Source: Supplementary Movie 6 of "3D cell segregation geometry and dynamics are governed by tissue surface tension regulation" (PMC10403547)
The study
The authors mix two vertebrate cell types in suspension in non-adherent agarose wells, film the 3D aggregates that form, and test what actomyosin contractility does in the arrangement of the two cell types.

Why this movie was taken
It compares an untreated co-culture (left, Ctrl) with one treated with Y27632 (right), an inhibitor of Rho kinase (ROCK), the main activator of non-muscle myosin 2. The text gives 100 µM for this cell pair. Red: primary goldfish keratinocytes (PFK), labelled with CellTracker Red. Green: EPC fish keratinocyte cell line, labelled with CellTracker Green. The dyes only identify cell type; they do not report contractility. About equal numbers of each were mixed. Each frame is a 3D reconstruction, seen obliquely in a wire box, from structured-illumination optical sections 10 µm apart. Images were recorded every 10 min; the printed clock, time after mixing, runs from 0.8 to 10.1 h. Scale bars 100 µm.

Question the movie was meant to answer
How are the two cell types arranged in the aggregate over time, and does ROCK inhibition make any difference?

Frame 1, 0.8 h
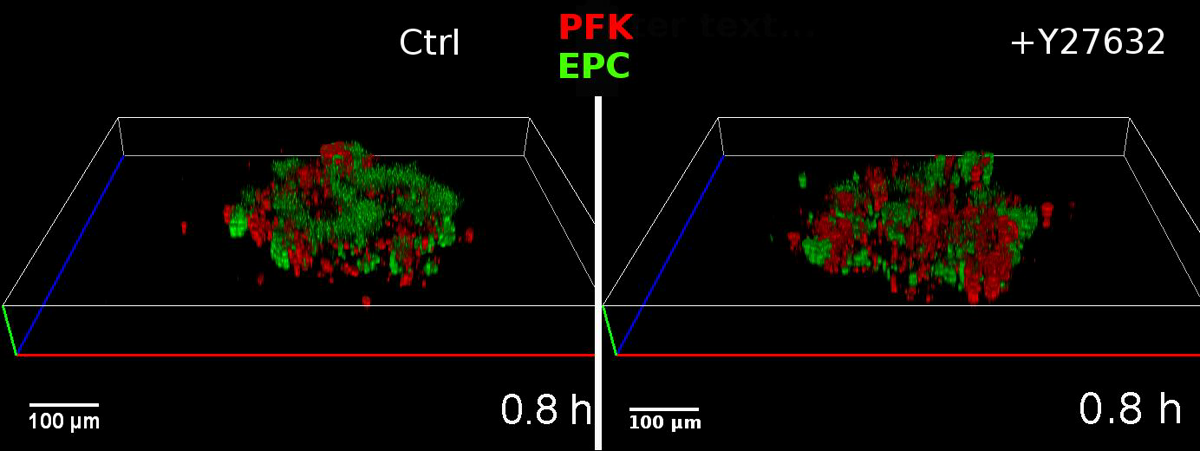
Two fish epidermal cell types, primary goldfish keratinocytes (PFK) and the EPC line, have been mixed on agarose they cannot grip, so their only firm holds are on one another. In such mixtures, cadherin contacts generally join cells while cortical actomyosin, driven by Rho kinase (ROCK) through myosin 2, sets cortical tension and how readily contacts expand. In other systems, differences in tension and adhesion make one type gather inside and the other spread around it; motility lets cells exchange neighbours. Y27632 lowers ROCK-driven contractility in both types, testing whether compaction and sorting need it, though at 100 µM other kinases may also be affected.

At 0.8 h, neither culture has formed a compact, rounded aggregate or a core and shell. Both are broad, ragged, gap-ridden collections with PFK and EPC at the margin and within, and a few stragglers outside. Mixing is already patchy: in the control, EPC cells form connected, sheet-like tracts with PFK clusters and small, possibly single-cell PFK groups between them; with the inhibitor, PFK patches are more prominent. These patches could reflect early like-with-like adhesion, incomplete dissociation or uneven settling. Because the two cultures start with different arrangements, the drug's effect must be judged from how each one changes.

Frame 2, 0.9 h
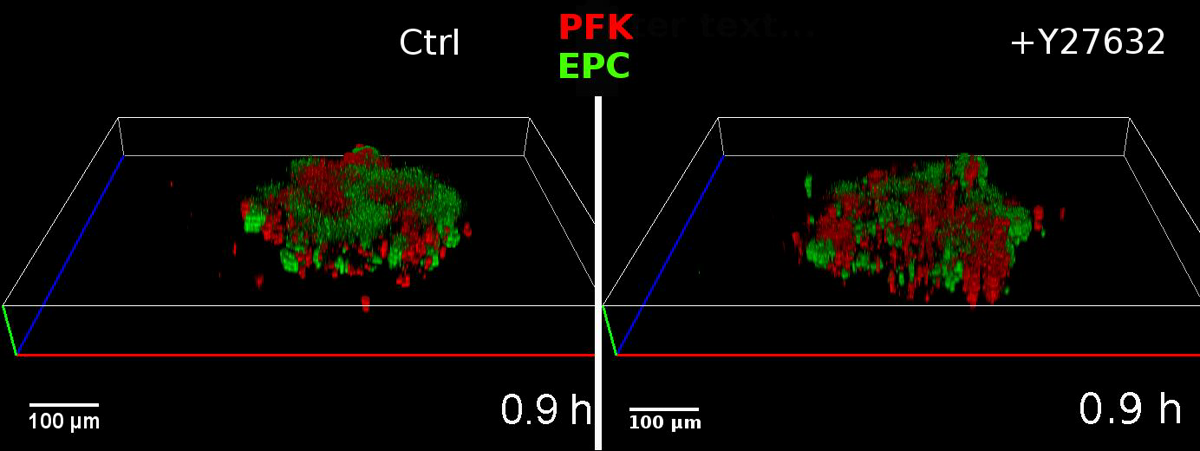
The control aggregate has begun to pull together. Its EPC cluster at one side and the neighbouring PFK have moved inward by roughly 20 µm, while a detached PFK cell in front stays put, so this is real tissue movement rather than drift. The opposite margin barely shifts, and the central gaps have largely filled. Neighbours moving together suggests that cells already linked by adhesions are being hauled in, probably by cortical actomyosin tension and expanding contacts.

A broad PFK patch now occupies part of the upper control aggregate where EPC cells and gaps were visible before. Ten minutes is short for so many cells to sort one by one; piling up or folding of the loose sheet probably brought PFK into view, although 10 µm sections could exaggerate the change.

With Y27632, the outline and major PFK and EPC patches change much less. That fits weaker contractility slowing compaction, but one interval cannot establish it. Neither culture has formed a core and shell.

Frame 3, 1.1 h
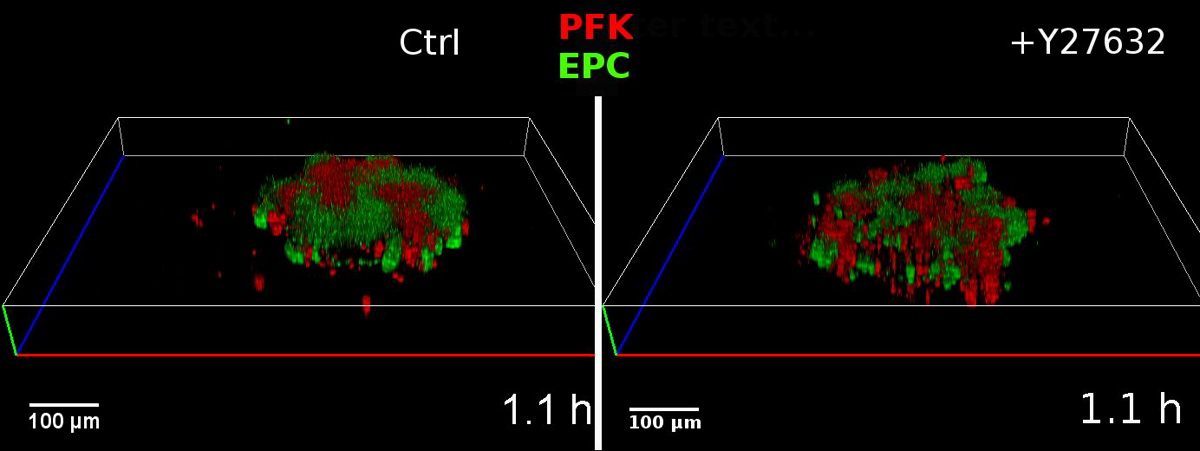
The control aggregate keeps pulling in while it consolidates. Its projected outline shrinks by roughly another 9%, about as much as in the previous interval, because its EPC cluster at one side creeps inward by about 10 µm and a mixed PFK and EPC knob at the back settles into the main mass; the opposite margin does not retreat. Most remaining gaps close, so loosely touching cells are becoming a continuous tissue. EPC cells form a more continuous tract across the near face, where small PFK groups showed before, while the PFK patches look more connected behind and beside it. Probably expanding like-with-like contacts are joining existing clusters, though EPC cells sliding over PFK or folding of the sheet would look similar. The near edge remains ragged, with mixed clusters and small gaps.

With Y27632, an outlying EPC cluster moves toward the main mass and the EPC lobe on the opposite flank draws in too, so gathering continues despite the inhibitor, perhaps through adhesion or residual contractility. The outline shrinks by only about half as much as the control's. Its major PFK patches stay interspersed with EPC and its outline remains angular. PFK still lie along the rim in both cultures, so neither has an enclosing EPC shell.

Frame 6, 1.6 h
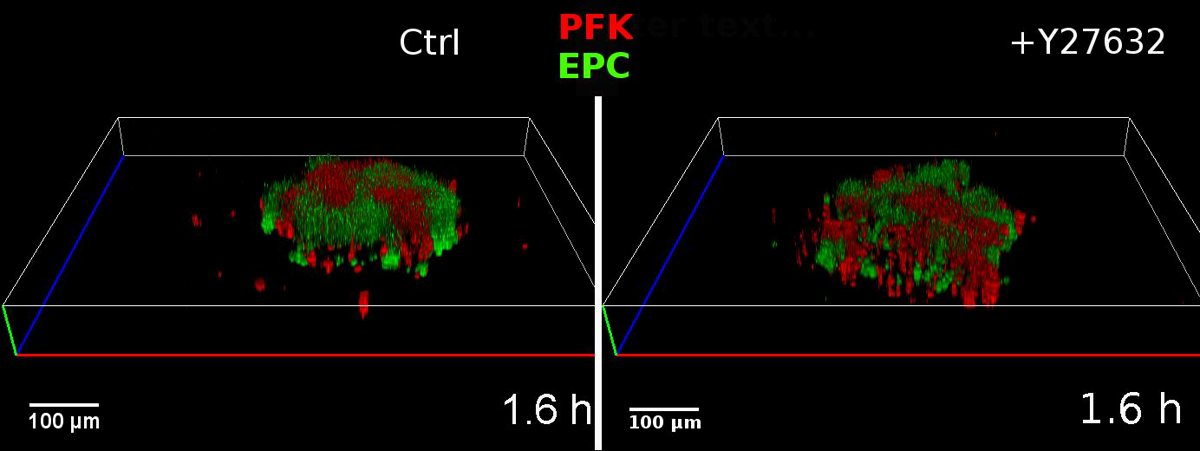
The control aggregate keeps tightening, though more slowly: its outline shrinks by about 6% in this half hour, with both side margins drawing in slightly. Along one flank, separate EPC clusters merge into a continuous band and the small PFK groups between them pass out of view. The PFK patch next to this band stays in place, running from the upper face down to the near rim, so like-with-like contacts are joining neighbouring clusters without a large exchange between domains. The near edge is still a row of separate PFK and EPC clusters with gaps.

The broad PFK patches on the upper face are dim and grainy, unlike the bright cells along the lower rim. Imaging probably fades before it reaches the far side of the tissue, so these PFK may be interior cells seen in section rather than cells exposed to the medium. In other aggregates from this study (A431 with HT1080), a surrounded core looks the same in this kind of view. An enclosing shell must therefore be judged mainly from the rim, where PFK remain.

With Y27632, cells also rearrange. A small PFK group at the back gradually disappears among EPC cells, which join along the back and one side, while PFK form a more coherent central band. Both sides move in, one by roughly 15 µm, and the whole narrows by about 10%, at least matching the control over this interval. Gathering and local like-with-like coarsening can therefore proceed despite the inhibitor. Its near edge barely retreats and remains gap-ridden and jagged, but at this point the control's rim is hardly smoother.

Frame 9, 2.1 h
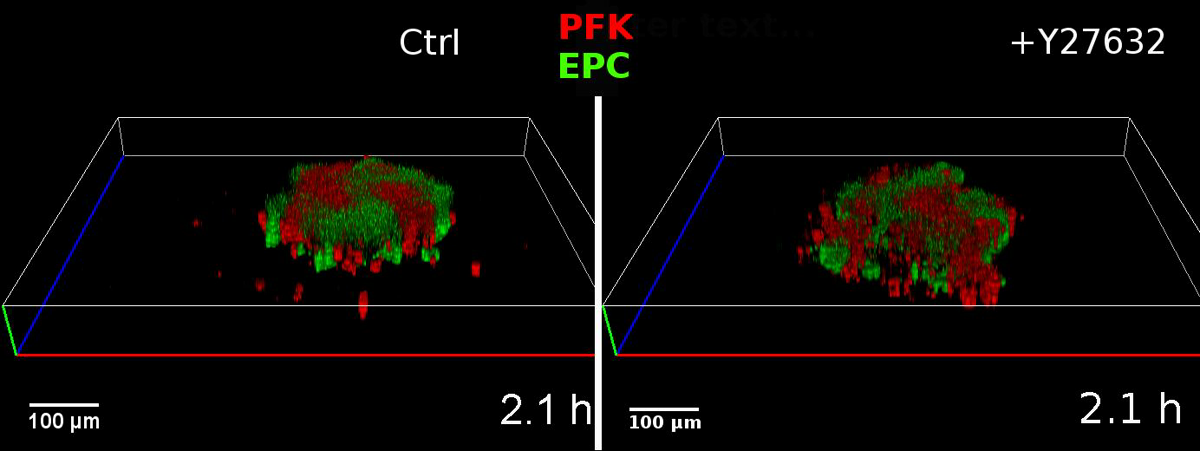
PFK and EPC appear to be coarsening into larger domains in the control. The two PFK patches on the upper face spread toward each other, narrowing the EPC bridge between them, and one now runs down the flank to join PFK there. The EPC band stays on the near face but loses its upper margin to PFK. Like-with-like contacts are probably growing where patches meet, though turning of the tissue, or a different level of the interior coming into view, could also change which PFK are seen. Compaction continues at about the same pace, the outline shrinking by roughly 7%, while small EPC groups along the near edge gather into chunkier clusters. Loose PFK remain outside; one, if correctly followed, shifts tens of micrometres in about 10 min, by crawling or by being carried in the medium.

With Y27632, part of the ragged near margin tightens and an EPC cluster there rounds up, so local cohesion continues, but the outline shrinks by only about 3% and begins to lag behind the control. PFK still jut out at the edges and interleave with EPC. Weaker cortical tension could explain this lag, although the uneven starting shape could contribute.

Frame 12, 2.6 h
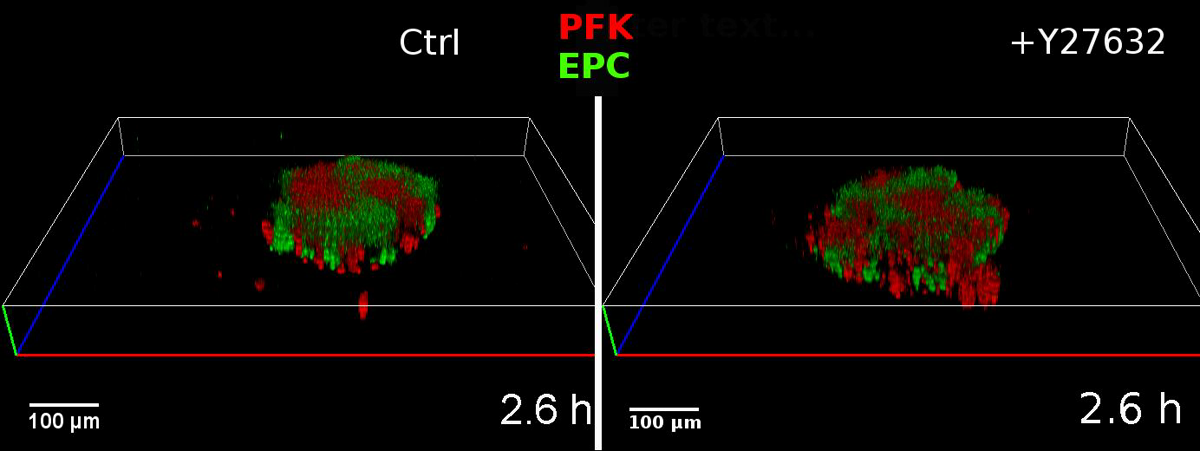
The control aggregate is tightening again. Its width falls by roughly 10%, mostly in one step around 2.2–2.4 h when the whole mass shifts sideways while a loose PFK in front stays put. That burst suggests adhering tissue is being hauled in together, plausibly by cortical tension, and it leaves the outline clearly smoother and rounder. EPC cells now link the side cluster to the near-face band, cutting off the PFK that ran down that flank, and the EPC bridge between the upper PFK patches is wider again. My 2.1 h reading of PFK patches growing together therefore does not hold; tilting or reshaping probably changes which cells come into view. PFK remain along the rim, so no complete shell has formed; those on the upper face may be interior cells seen in section.

With Y27632, gathering continues and the main mass also narrows by about 10%: both sides draw in, PFK projections retract or merge, and gaps near the ragged margin fill, mainly by 2.6 h. The PFK lobe at the near corner still protrudes, leaving the aggregate lopsided, and the total outline has shrunk by about a quarter since the start, against more than a third in the control. Residual contractility or adhesion alone could support this slower gathering.

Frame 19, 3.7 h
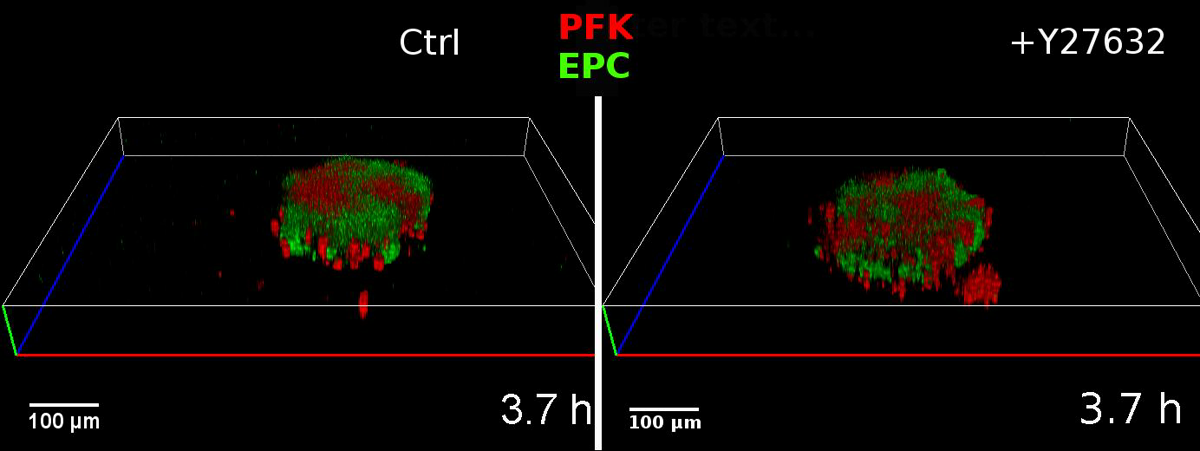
Both aggregates keep tightening, but the Y27632-treated one changes more. Its main mass draws inward and rounds up, while the PFK lobe at its near corner stays put and contracts into a compact clump. The connection between them thins, leaving a visible gap by 3.7 h. Tissue cohesion therefore still drives gathering under the inhibitor, through residual contractility or adhesion. The lobe was probably too weakly attached to be pulled in, though its PFK hold one another firmly; it may be an undissociated clump, and some of the earlier contact may have been overlap in this oblique view. EPC cells now occupy more of the flank beside it, where PFK had been exposed.

The control narrows by somewhat under 10%, gradually. Its upper PFK patches and the EPC band keep their layout, so large-scale exchange between domains is slow. Along the near rim, PFK become rounded, bead-like groups where EPC clusters also stood. They seem poorly integrated, possibly being squeezed outward. Neither culture has a shell.

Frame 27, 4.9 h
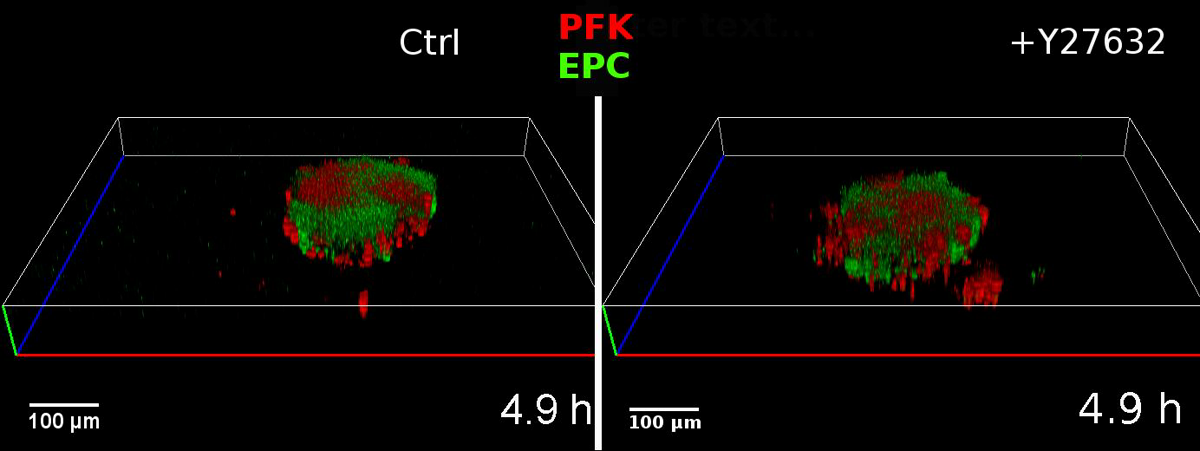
Compaction has largely levelled off in both cultures, and the control now changes mainly at its rim. Its PFK groups multiply or merge along both flanks and the near edge, while the two prominent EPC clusters at the near corners shrink from view. The protruding PFK are drawn almost flush with the main mass, and none is clearly lost from it. That weakens my suggestion that they were being squeezed out; they are probably adhering to the EPC-rich flank and one another, forming a discontinuous border. They could be migrating there, being exposed as the tissue tightens, or being overlain by fewer EPC cells. The upper PFK patches and EPC band persist, so this is local rearrangement rather than global sorting.

With Y27632, the width hardly changes. Loosely attached PFK still project from one side, and the PFK clump remains separate, with no pull between it and the main mass. PFK and EPC stay interleaved, consistent with weak tension, though their patchy start also matters.

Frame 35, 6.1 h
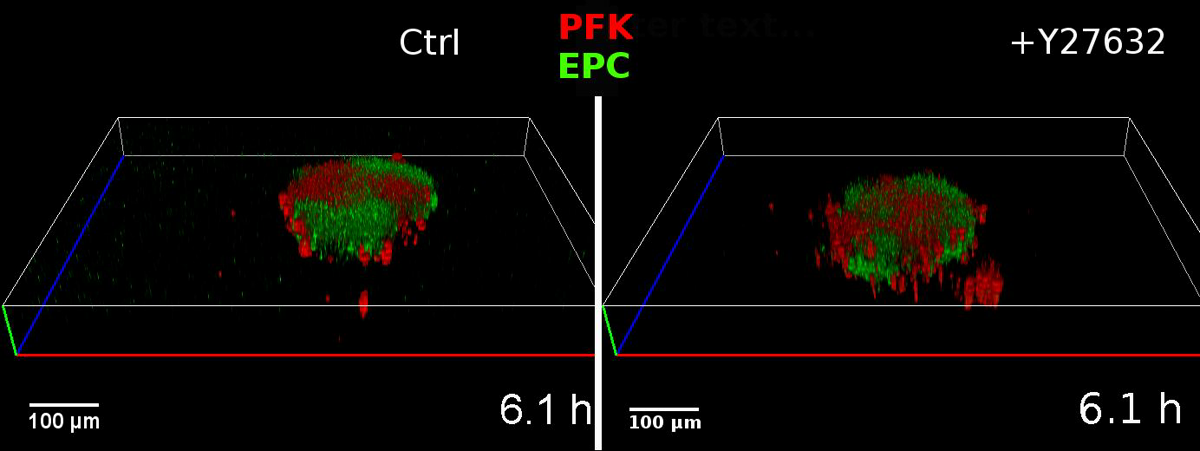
Both cultures are now coarsening by like-with-like contact rather than shrinking, and the control does so further. In the control, whose width holds steady, the PFK–EPC boundary per visible area falls by about a fifth. The upper PFK patches extend toward each other until only a thin, mixed EPC bridge separates them, making a nearly continuous arc between EPC tissue in front and behind. This bridge has narrowed and widened before, so slight tilting could still contribute. The many small PFK groups along the near rim gather into fewer, chunkier clumps with EPC exposed between them, so the border is not closing into a shell. One PFK group bulges from the flank around 5.4–5.7 h and then settles back, showing that rim cells are mobile but stay attached.

With Y27632, loose PFK projections on one side draw in, and PFK link into a broad band across the middle, partly surrounding a compact EPC cluster near the front. The PFK–EPC boundary begins to fall here too, by a little over a tenth, so local cohesion and coarsening persist under the inhibitor, probably through adhesion, crawling or residual contractility, but the layout stays finer-grained than the control's. The detached PFK clump still does not rejoin. Neither rim shows one type enclosing the other, though the upper PFK arc and band could be parts of an interior PFK core seen in section.

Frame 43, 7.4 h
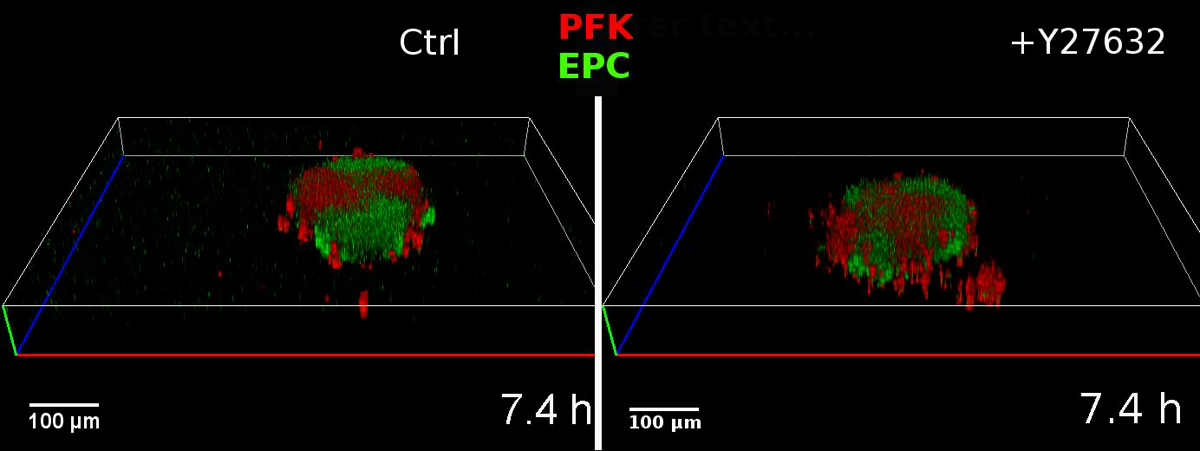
The control aggregate is turning as one body while its overall size holds steady. Mostly after 6.9 h, PFK at the back shift to one side, rim PFK on that side swing toward the front, the EPC face moves the opposite way, and an EPC clump on the far flank moves backward. The loose PFK in front stay put, so the tissue itself is turning, probably because it is well bound internally but barely held by agarose; rim-cell traction or fluid motion could turn it. The outline area does not change, so the body looks narrower mainly because it is seen from a new side, not because it has compacted. PFK and EPC keep their broad domains, and the PFK arc is now almost unbroken across the upper face.

That EPC clump appeared beside the flank around 6.7 h and then stayed with it, probably a floating cluster being captured, although emergence from the aggregate is possible.

With Y27632, the interleaved layout barely changes: PFK remain across the middle and along the ragged rim, and the separate clump does not rejoin. Neither culture has a complete enclosing shell.

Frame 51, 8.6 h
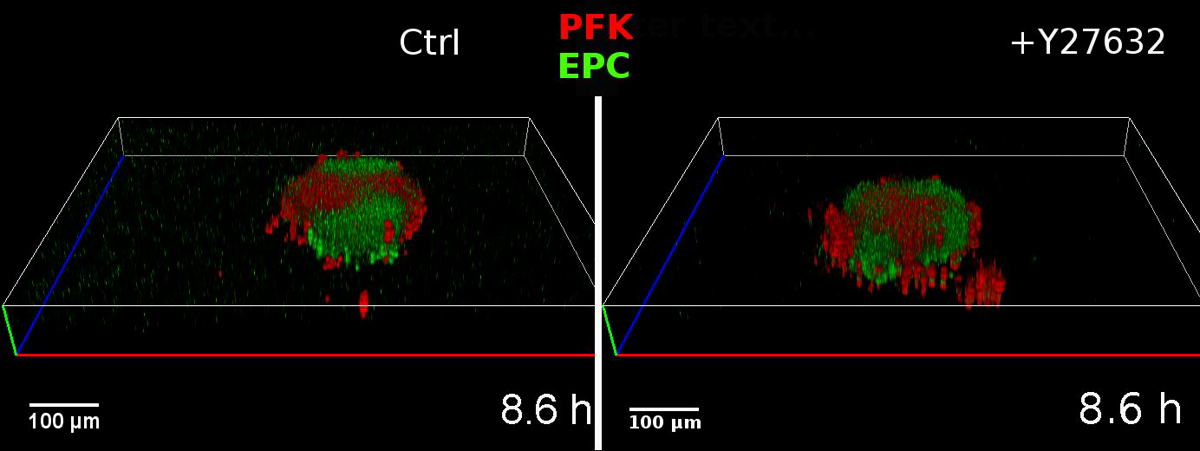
The control aggregate keeps turning, then partly reverses, so this is not steady rotation in one direction. Until about 8.1 h the near EPC face and the PFK knobs at the back continue in opposite directions; by 8.4 h both have swung partway back. PFK then reappear along one flank, and a PFK group comes onto the near face. That return argues for weak anchorage with changing rim-cell traction or fluid disturbance, rather than an internally directed spin. The EPC clump moves backward and settles closer to the flank by 8.1 h, then is no longer distinct; it may have been incorporated or hidden. The PFK arc between EPC domains persists, so the altered rim need not mean sorting.

With Y27632, ragged PFK on one flank gather into a denser lobe, and EPC cells gradually link the back to the front cluster, largely separating that lobe from the central PFK band. Like-with-like rearrangement therefore continues under ROCK inhibition, although neither type encloses the other. The detached PFK clump stays separate.

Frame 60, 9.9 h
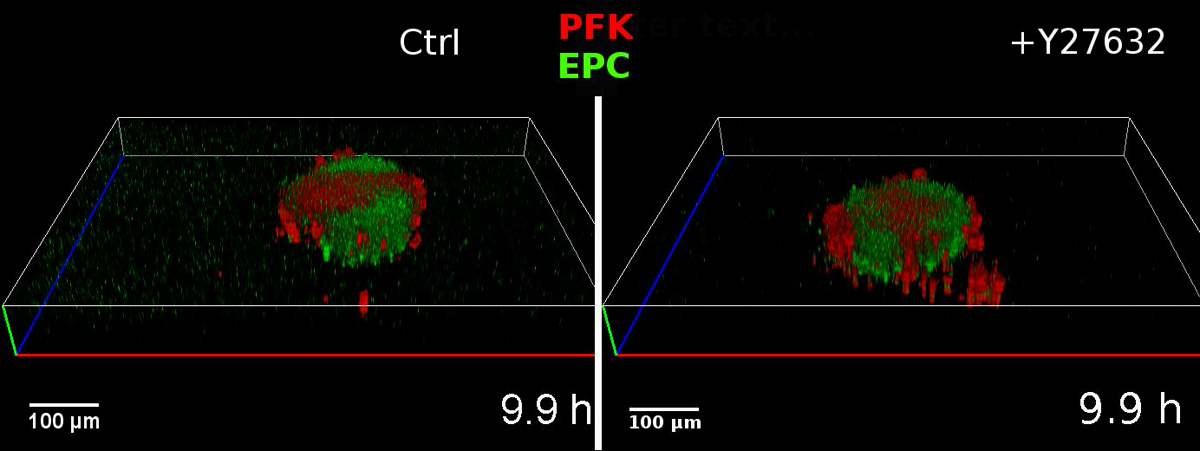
The control aggregate turns slightly once more, then settles. From 8.6 to about 9.1 h, PFK knobs at the back shift roughly 10–15 µm one way while the EPC cluster at the near corner and the EPC face shift a similar distance the other way. The knobs then drift partly back, but the near face keeps its new position, so the later change is rearrangement as well as turning. Loose PFK on one flank draw in by about 15 µm and the outline tightens by only a few percent. Turning probably accounts for part of this, with cortical tension or adhesion tucking in poorly attached cells. PFK below the near edge vanish as small PFK groups become visible in the EPC face from 9.2 h; they may be incorporated, brought into view by the turn or newly arrived. The broad PFK arc persists.

With Y27632, EPC cells increasingly surround the central PFK patch as its connection to the ragged near rim narrows. Thus local rearrangement continues, moving toward a PFK centre with EPC around it, although the view cannot show whether EPC also close over it. Rim PFK and the separate clump remain outside. Both cultures retain PFK at the rim, with no complete shell; a single pair with differing starts still limits attributing layout to ROCK.

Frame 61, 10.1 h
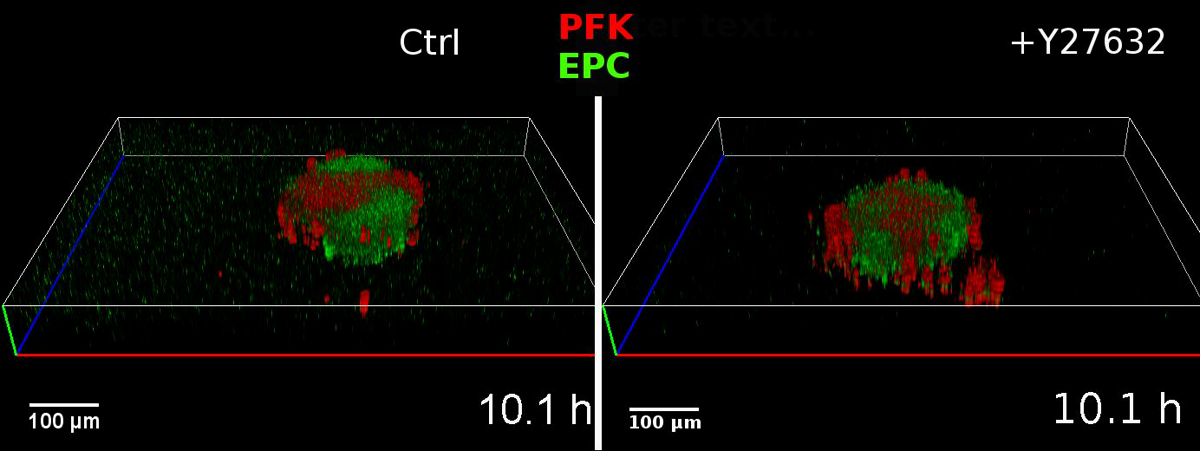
Both aggregates end the movie cohesive but only partly sorted, and this last interval brings little change. The control keeps its broad PFK arc between EPC domains, with PFK knobs at the back and along the flanks, so its like-with-like contacts appear stable on this timescale.

With Y27632, small PFK groups still shift along the near rim, and one becomes visible on the EPC flank, either by moving there or by being exposed. The central PFK patch, EPC around it and PFK lobes at the edges persist. The PFK clump changes shape slightly but does not clearly rejoin.

By 10.1 h, neither culture shows a complete shell of one type around the other, because PFK remain on both rims. The PFK across each upper face may nevertheless be an inner PFK mass seen in section, since imaging probably does not reach the far surface. Gathering and coarsening tolerate ROCK inhibition here, probably through adhesion, crawling or residual contractility, but both have gone less far than in the control: domains are smaller, PFK–EPC boundary is longer for the same visible area, and the rim is somewhat more ragged. That is consistent with weaker cortical tension slowing the process, but different starts and a single pair of aggregates cannot establish the cause.

